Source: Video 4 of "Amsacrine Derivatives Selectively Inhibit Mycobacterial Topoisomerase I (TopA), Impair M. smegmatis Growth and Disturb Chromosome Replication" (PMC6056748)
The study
The authors test amsacrine and four derivatives (XC-1 to XC-4) on topoisomerase I (TopA) activity in vitro, on growth of Mycobacterium smegmatis, and on chromosome replication in living cells followed by time-lapse microfluidic microscopy.

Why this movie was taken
It is the solvent control (1% DMSO, no inhibitor) for the movies of drug-treated cells. Strain JH01 carries the beta subunit of DNA polymerase III fused to EGFP (DnaN-EGFP, green); a green focus marks a replisome. Grey is the transmitted-light (DIC) image. Log-phase cells were loaded in a CellASIC ONIX B04A flow chamber and continuously fed 7H9 medium with OADC and Tween-80. Single panel, 47 frames; the methods give 10 min between images, but no clock is printed, so total duration is not confirmed. Scale bar 5 µm (shown in the first frame). The frames carry no treatment label; identification rests on the caption and file number.

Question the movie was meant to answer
Without inhibitor, how do the cells grow and divide, and how do the number, position and persistence of DnaN-EGFP foci change over time?

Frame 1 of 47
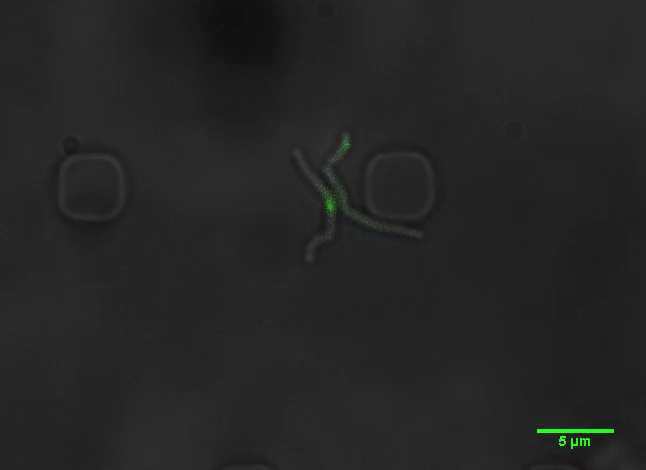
Mycobacterium smegmatis grows by adding new wall at its poles, the older pole usually elongating faster, then divides by a septum; sisters often snap into a V and stay attached for a while. Its single circular chromosome is copied by two replisomes starting from one origin. DnaN is the sliding clamp that tethers the polymerase to DNA, so clamps gathered at active forks make DnaN-EGFP a focus, while unloaded clamps spread through the cytoplasm. In other work the focus appears slightly off midcell, often splits and merges during a round of about 2 h, then disperses for roughly half an hour before the next round [PMC6761567]. TopA relaxes the negative supercoils left behind moving machinery such as RNA polymerase, so inhibiting it could disturb replication and growth. This solvent control should show the undisturbed cycle.

The population starts as two kinked rods lying side by side, roughly 8.5 and 10.5 µm along their length. That is long for single cells, and the sharp bends are probably junctions between sisters that have not separated, although no septum is resolved. One rod holds a loose DnaN concentration near its middle, suggesting ongoing replication there. The other has mostly diffuse DnaN with a weaker concentration near one tip, so its replication state is uncertain from one image.

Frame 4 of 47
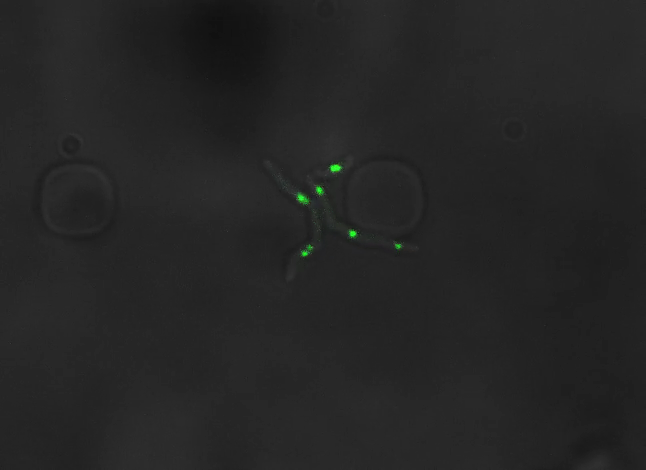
Several compartments of the chains appear to have started copying their chromosomes, moving clamps from the cytoplasm onto DNA. In the rod that was mostly diffuse, the short end segment forms a bright DnaN focus first. The rest stays hazy, then gains three foci roughly 3 µm apart as its haze fades, pointing to near-synchronous clamp loading, probably at newly fired origins. Sharper focus may exaggerate the first change, but the three later foci appear without a comparable focal shift.

The other rod keeps its midregion focus, now elongated, while the segment beyond its bend gains a focus that becomes a close pair, perhaps sister replisomes moving slightly apart. Foci in separate segments support the idea that these are chains of sisters, although whether the three-focus stretch is one cell or two remains unclear. The short end segment also bends more sharply from its neighbour, consistent with sisters hinging apart. Elongation is too slight to measure confidently.

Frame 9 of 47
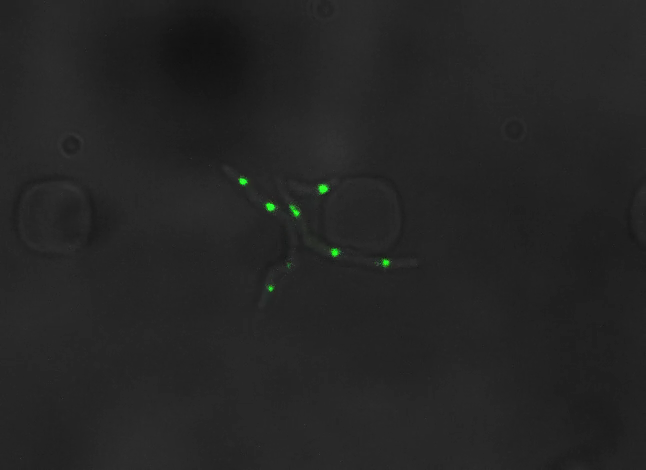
The population is growing while its compartments pass through different replication stages. Relative to the fixed chamber posts, the free tips move outward, and the stretch beyond the last focus of the longer chain lengthens by roughly 0.7 µm, as polar growth predicts. That chain keeps all four DnaN foci, consistent with long, uninterrupted rounds of copying; the one nearest the hinge loosens briefly, then re-forms elongated, perhaps as partly resolved sister replisomes.

The other chain behaves differently. Its close pair beyond the bend breaks into faint speckles and haze, so clamps have probably been unloaded as a round ended, before a small focus returns farther along. That short life makes the pair more likely late forks than the new start I suggested, although focus drift could contribute. In the opposite arm, the haze fades, then a second focus appears abruptly about 2.5 µm from the persistent one and brightens, more like clamp loading at a separate site, probably a new initiation, than gradual splitting.

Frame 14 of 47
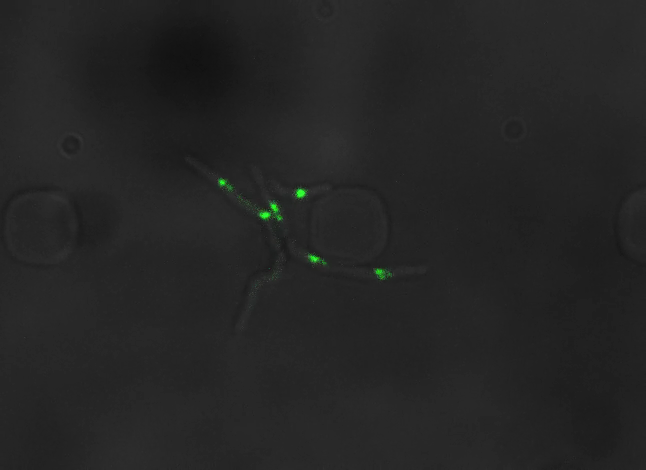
One compartment has probably left replication while its neighbours keep copying. In the lower arm of the hazier chain, the small DnaN focus soon disappears and clamps stay spread along the cell through the later frames, even though foci elsewhere are sharp. The focus that returned there was therefore probably a late remnant of the ending round, not a new start. The arm still lengthens, so growth does not require visible replisomes.

In the opposite arm, the inner focus resolves into a string of spots reaching toward the outer one. The middle spots then fade to haze, leaving two foci about 3.5 µm apart, up from 2.5. Separating replisomes, or clamps left on DNA and then released, could explain this.

In the other chain, the hinge focus blurs briefly, partly through focus drift, then resolves as a close pair, probably sister replisomes. The two farther foci elongate and move about 1 µm apart. Free tips advance roughly 1–2 µm relative to the posts, faster than before.

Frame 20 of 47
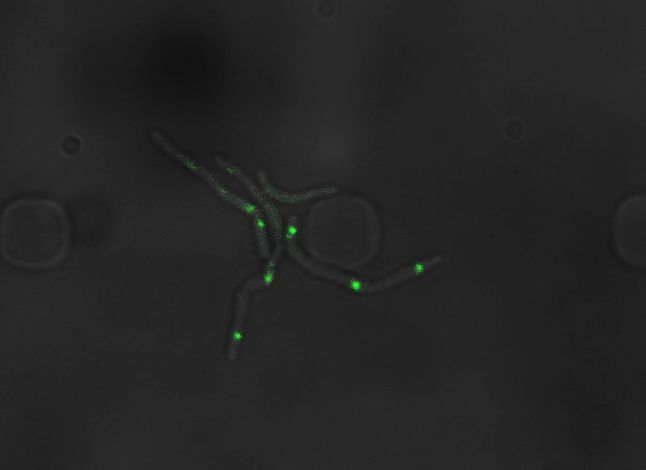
Most of the longer chain finishes the replication round it began near the start, roughly 13–16 intervals earlier, or somewhat over 2 h if frames are 10 min apart; cells carrying a similar clamp fusion took 119 ± 16 min in other work [PMC6761567]. In the stretch beside the post, one DnaN focus disperses and the other shrinks. One frame later three compact foci appear at new, spread-out positions, so new origins have probably fired after almost no gap. The hinge pair and the short end segment's bright focus also dissolve, but those segments stay largely diffuse. Sisters therefore differ in how soon they reinitiate.

The lower arm of the other chain loads clamps at two separate sites within one interval and keeps both foci, ending a gap of four diffuse frames; probably two sister chromosomes are now being copied. In the opposite arm, an inner pair separates to about 1 µm while the outer foci weaken toward haze.

The stretch beside the post now exposes an inner pole, suggesting it has come apart from its sister. Free tips advance about 1–2.5 µm relative to the posts, so growth continues through both replicating and diffuse states.

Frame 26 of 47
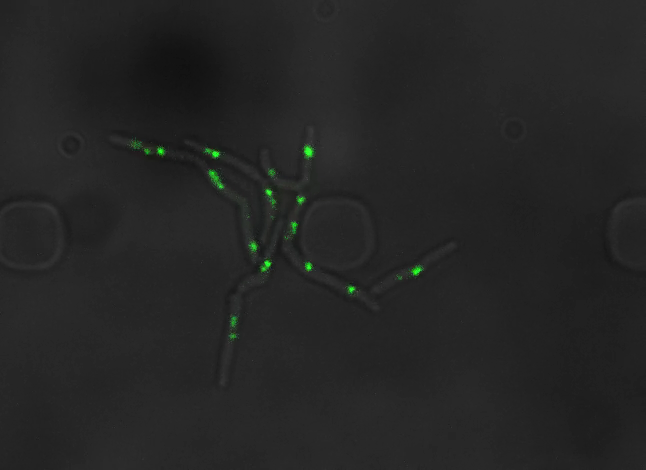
Segments that had finished copying are starting again, and sister cells are coming apart. In the curved, diffuse cell above the post, one arm forms a bright DnaN focus after four diffuse frames, and the shorter arm gains a fainter one about a frame later, so the earlier diffuse state was a gap between rounds, not an arrest. The hazy cell beside it gains two persistent foci. The long outer arm first dims to haze, as expected if a round ends there, apart from a focus near its base. It then loads clamps within one interval, one bright focus in its inner half and a string of spots in its outer half, probably on separate sister chromosomes.

Separation follows its own timing. The stretch beyond the post abruptly kinks and exposes an overlapping pole between two focus-bearing sisters, so replication was already under way before they visibly separated. Later the curved cell's arm swings upright and the outer arm bends between its two halves, consistent with sisters hinging at a septum.

Beside the post, one focus disperses, returns, then three appear along that cell; whether these are new starts is unclear. The lower free tip advances roughly three cell widths, so growth continues throughout.

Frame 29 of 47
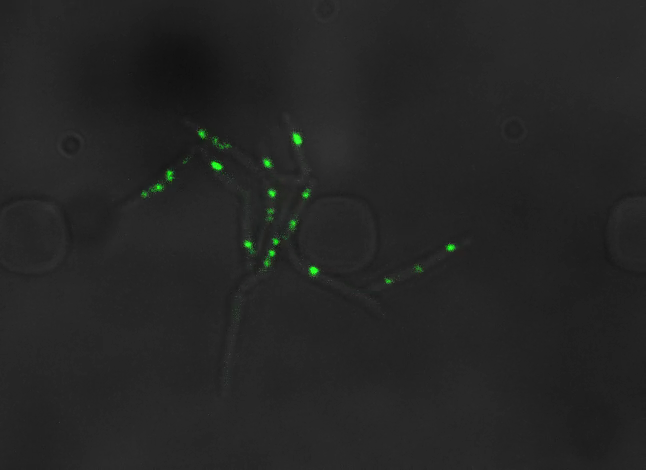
Sister cells are ending replication rounds at different times, and another pair is hinging apart. In the lower arm, DnaN foci scatter, gather into one bright spot, then dissolve within one interval into faint haze, so clamps have probably been unloaded as the round ended, about 14 intervals after it began, similar to the earlier round. Its neighbour across the bend keeps copying, its close pair spreading into about three spots.

Beyond the post, the inner sister loses its outer focus but keeps a brighter one. The outer sister gains a strong focus near its free tip as two weaker spots persist; this may be a new start overlapping late forks, or a relocated replisome. Focus drift cannot easily explain these differences, because foci elsewhere stay sharp.

The long outer arm swings progressively about its junction, supporting separation at a septum, with foci in both halves throughout. The inner half's elongated focus resolves into a pair, then compacts, as expected if sister replisomes part and rejoin. The curved cell's short-arm focus strengthens, supporting initiation there. Free tips still advance.

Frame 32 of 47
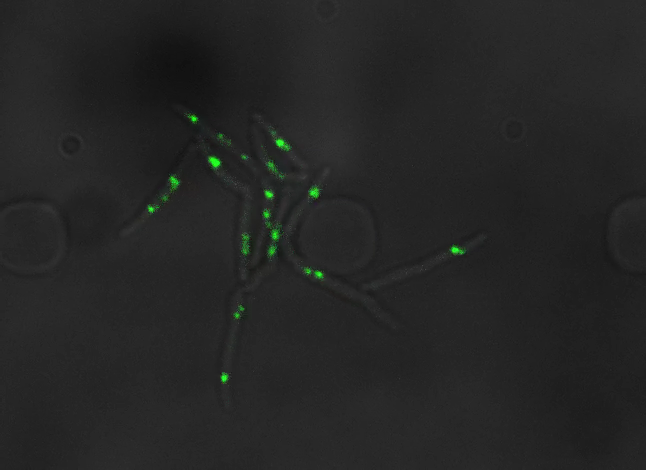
The lower arm starts copying again after a short gap: DnaN stays diffuse for at least two frames, then clamps load almost simultaneously at two sites several cell widths apart. The inner focus then becomes a close pair. As in this arm's earlier restart, this suggests that two segregated sister chromosomes fired together, perhaps before the cell divided.

Beyond the post, the outer sister's two weak spots disappear while its strong focus near the free tip persists, pairing and then compacting. This favours old forks finishing as a newer round continues, although relocation is not excluded. The inner sister's single focus resolves into a pair, probably sister replisomes parting. Beside the post, the lower foci vanish while the one nearest the exposed pole brightens and persists, so replisomes there are not lost together.

The curved cell's arm folds over toward its sister and the long outer arm swings further, both still carrying foci. Free tips keep advancing, so growth continues through both replicating and diffuse states.

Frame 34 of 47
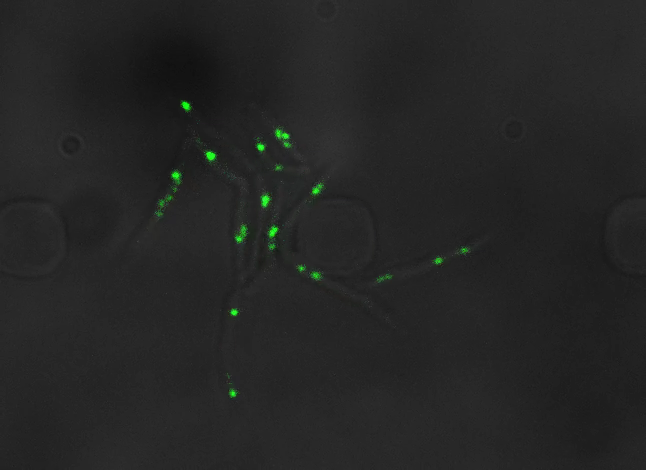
The outer sister beyond the post shifts replication state within one interval. Its single DnaN focus near the free tip gives way to two weaker foci about two to three cell widths apart, and a third, elongated focus appears in the formerly empty inner half. Clamp loading there is probably a new initiation on a second chromosome. The outer two could be parted sister replisomes or the result of a finished round and restart.

In the cell whose pole lies beside the long outer arm's junction, two weak spots fade out while the focus near the pole brightens, so replisomes again end separately within one cell. In one arm of the curved cell, an elongated focus resolves into a pair that keeps separating, as expected for sister replisomes. The lower arm's inner pair merges, and its outer focus moves farther away, supporting two segregating chromosomes. Growth is hard to judge because the tips soften with focus.

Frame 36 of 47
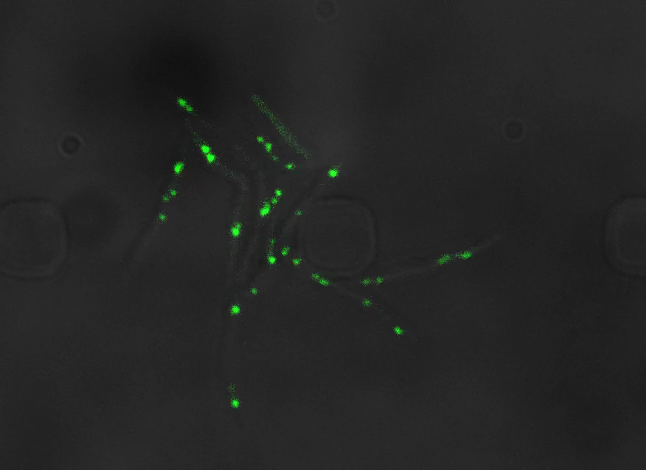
One arm of the curved cell finishes its replication round abruptly. Its clustered DnaN foci give way within one interval to haze along the whole arm, which persists into the next frame while foci in neighbouring cells stay sharp. That points to clamp unloading rather than focus drift, about 13 intervals after this arm began copying. The shorter sister arm, against which it had folded, still holds foci, now a string of weaker spots.

Other compartments load clamps. The inner sister beyond the post keeps its inner foci while its empty outer half gains a faint spot near the tip, then two separate foci, probably a new initiation on a second chromosome. In the cell along the post's upper side, an elongated focus splits, then becomes a bright spot near one pole and a faint one several cell widths away. Parting replisomes or a quick restart on two chromosomes could explain this.

The long outer arm's inner focus resolves into a pair. The lower arm's two foci move farther apart as its outer focus shifts tipward, consistent with continued elongation.

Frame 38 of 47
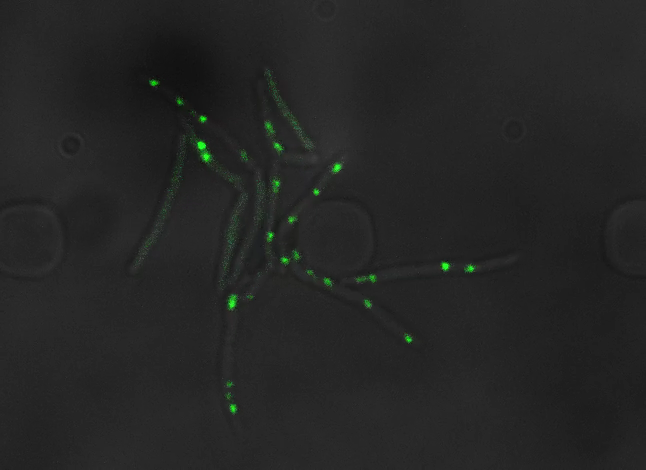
Several neighbouring cells finish copying almost together. In the outer half of the long outer arm, four DnaN foci give way within one interval to haze along the cell. Between that arm and the post, two lengths of the adjoining rods lose their bright foci more gradually, one dimming first and the other compacting, until both are hazy. Foci and cell outlines elsewhere are sharp, so clamp unloading explains this better than focus drift. The outer half's round lasted about 13 intervals, close to earlier rounds, while the arm's inner half keeps its bright pair.

The curved cell's diffuse arm has not restarted after four frames, yet it swings upright beside its still-replicating sister.

Other cells keep copying. In the cell next to the long arm's junction, a close pair becomes three foci spread along the outer stretch as its tip pushes outward; parting replisomes or a new initiation could produce this. Along the post's upper side a middle focus appears, possibly a parted replisome.

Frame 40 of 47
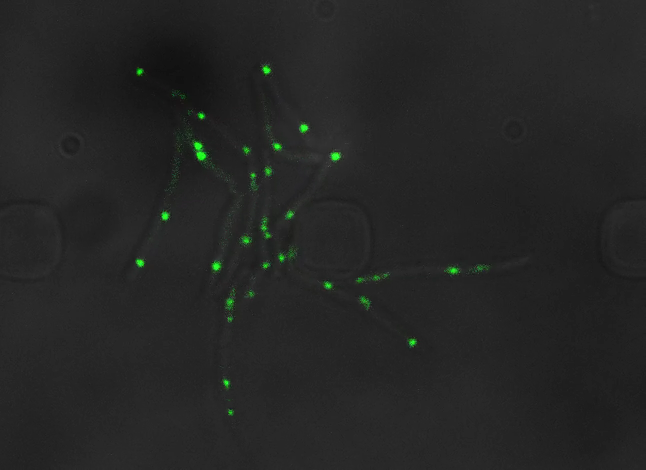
Cells that had just finished copying restart almost together. Within one interval DnaN gathers into two separated foci in the curved cell's diffuse arm, and into bright foci in the outer half of the long arm and in both hazy rods near the post. All strengthen or persist, as expected for clamps loading at newly fired origins. The curved cell's arm waited four frames and the long arm's outer half two, so the gap varies between cells.

In that outer half, haze clears around the two new foci but stays in the stretch nearer the junction. A shared cytoplasm should be depleted throughout, so a septum has probably closed between a replicating and a non-replicating daughter, although none is resolved. The rod leading away from the junction may be similar: it forms one bright focus toward its far end while haze, though weaker, persists along the rest.

Elsewhere, the curved cell's other arm loses its upper focus to haze but keeps the lower one. The middle focus along the post's upper side vanishes while its neighbours persist. Free tips still advance.

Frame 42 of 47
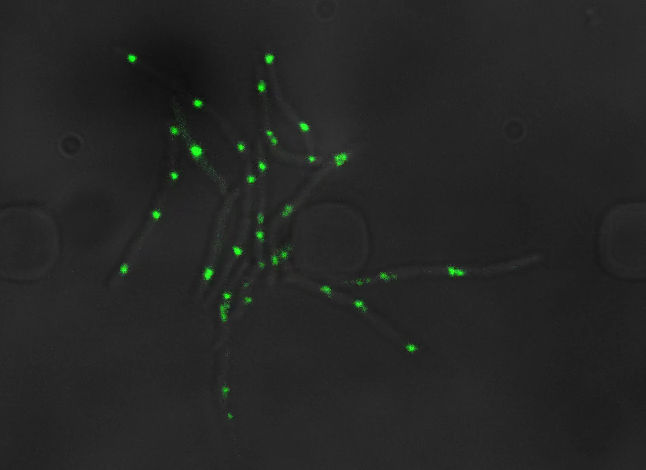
A daughter cell that lagged its sister has now started copying. In the outer half of the long arm, the hazy stretch nearer the junction gains two separated DnaN foci; both strengthen in the next frame as its haze clears, while the two foci farther out persist. This start, two intervals after its neighbour's, supports a septum between them, and two sites again suggest two chromosomes firing together. In the arm's inner half, the bright pair merges into one large focus, as sister replisomes can.

The curved cell's other arm regains an upper focus that brightens over two frames as haze fades, probably a restart where a round had just ended. Its lower focus resolves into a pair. A further focus appears near the bend where the arms meet, although which arm owns it is unclear.

The restarted rods near the post keep their foci: one rod's loose string draws into a compact spot, while the middle rod's elongated focus resolves into two, as sister replisomes in established forks do. Free tips advance about one cell width.

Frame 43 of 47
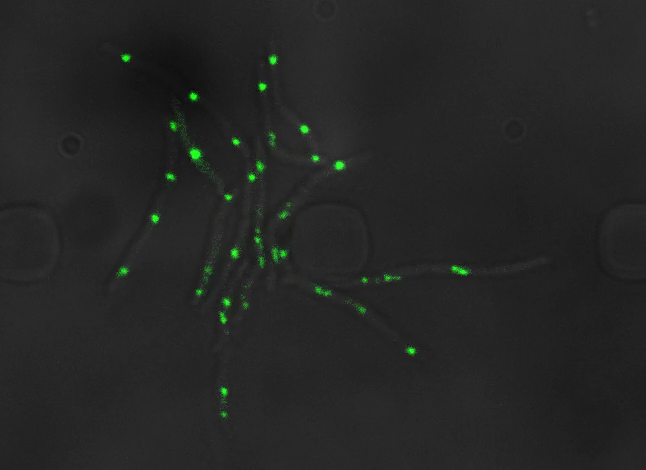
Replication mostly continues from the recent restarts, with one cell rearranging sharply. In the rod leading away from the long arm's junction, the single bright DnaN focus gives way to two weaker foci farther apart, with haze still along the cell. This rod restarted only about four intervals ago, so parting sister replisomes fit better than clamp release at the end of a round; neighbouring foci stay sharp, so focus drift is unlikely. A new focus appears where that rod's pole meets the long arm's inner half, but its owner is unclear, and one frame cannot establish an initiation.

Both pairs in the long arm's outer half persist, supporting established forks in each presumed daughter. The focus at the curved cell's bend also persists, so it was not flicker. Along the post's upper side, the irregular focus near the outer end compacts into one bright spot, consistent with replisomes drawing together.

Below the post, the outer sister's free tip advances slightly, so growth continues during replication.

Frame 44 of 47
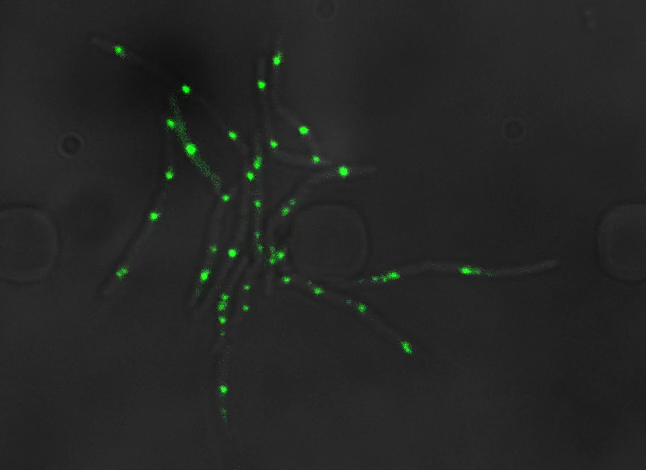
The rod leading away from the long arm's junction probably begins copying a further chromosome. Its remaining haze clears as DnaN concentrates in a bright focus toward the far end and a smaller one about three cell widths nearer the junction, while the focus at the junction persists. With the rod only about five intervals into its round, a delayed start on a second chromosome fits better than a whole new round, although parting replisomes remain possible. The junction focus probably belongs to this rod, because the long arm's inner half stays hazy around its own large focus. That haze strengthens clearly while the focus hardly dims, so released clamps are not obviously its source.

Below the post, the inner sister gains a focus near its inner pole, a possible initiation, or a replisome parted from the next focus, that needs another frame to confirm. In the curved cell, a loose, elongated focus compacts, while the lower arm's outermost focus fades and its neighbour persists. The outer half of the long arm keeps all four foci. Several free tips advance, so growth and copying continue together.

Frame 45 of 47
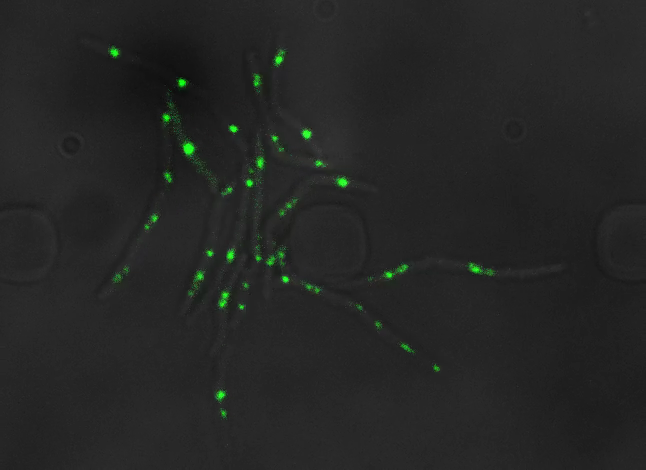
A middle rod near the post is probably unloading part of its replication machinery. Its two intermediate DnaN foci disappear within one interval and haze spreads along the rod, while a bright focus remains toward one end and a small one near the other. Neighbouring foci stay sharp, so clamp release fits better than focus drift.

Below the post, the inner sister keeps the focus near its inner pole, supporting the suspected initiation. In its outer half, two main foci give way to a row of four weaker ones reaching closer to the free tip. Two parting replisome pairs could explain this, although new starts are possible.

The rod leading away from the long arm's junction retains its foci, supporting a committed round, and its brighter one stretches into a string. The lower arm's outermost focus brightens again, so its earlier fading was not lasting unloading, but two smaller foci nearer its base vanish. The long arm's inner half has not released its large focus. Several free tips advance, so growth continues.

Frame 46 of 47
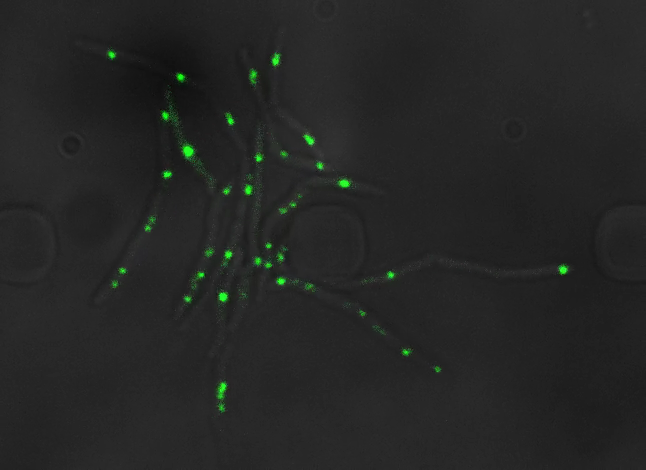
The outer sister beyond the post probably ends one replication round within this interval. The bright, elongated DnaN focus in its outer half vanishes and haze spreads along that stretch, while its inner foci shrink to one spot, as expected if clamps are released. A bright focus also appears at the extreme free tip, many cell widths from the lost one. A new start on a tipward chromosome is possible, but so is relocation or a non-replicative cluster, and one frame cannot decide.

The middle rod stays hazy, supporting partial unloading, yet its small end focus brightens as the opposite one dims. In the rod leading away from the long arm's junction, the string resolves into two separated foci, as parting replisomes would. The inner sister's focus near its inner pole persists, while its next few spots weaken. The long arm's inner half still holds its large, undimmed focus within haze, so that round shows no sign of ending.

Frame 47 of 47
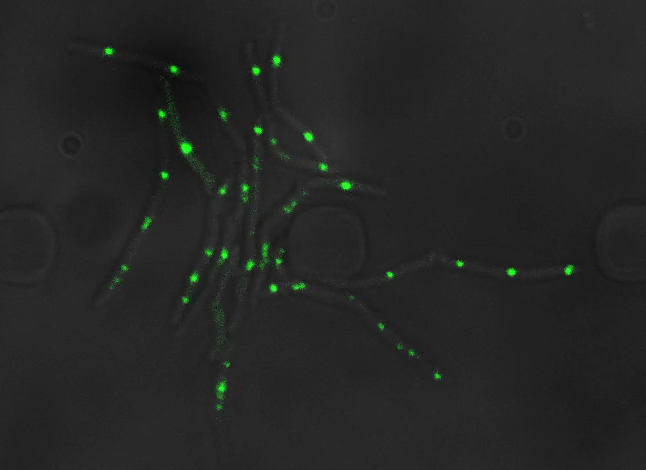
The outer sister beyond the post restarts copying almost at once. In the stretch that had just gone hazy, two DnaN foci appear and the haze fades, leaving a spaced row with the focus at the free tip. That row fits clamp loading on at least two segregated chromosomes, and the tip focus's persistence makes a replisome there more likely, though relocation is still possible.

The rod adjoining the lower arm's base does the reverse: its bright focus dissolves into haze while foci beside it stay sharp, so its round has probably ended. In the middle rod, the end focus lies about three cell widths farther out, with a weak spot behind it; parting replisomes or a shift with continued unloading could explain this. The long arm's inner half keeps its large focus in haze, 23 intervals after a focus formed there and with no dispersed frame since, much longer than the completed rounds.

Some free tips still advance. Without inhibitor, growth continues to the end as individual compartments lose foci and usually regain them on their own schedules.

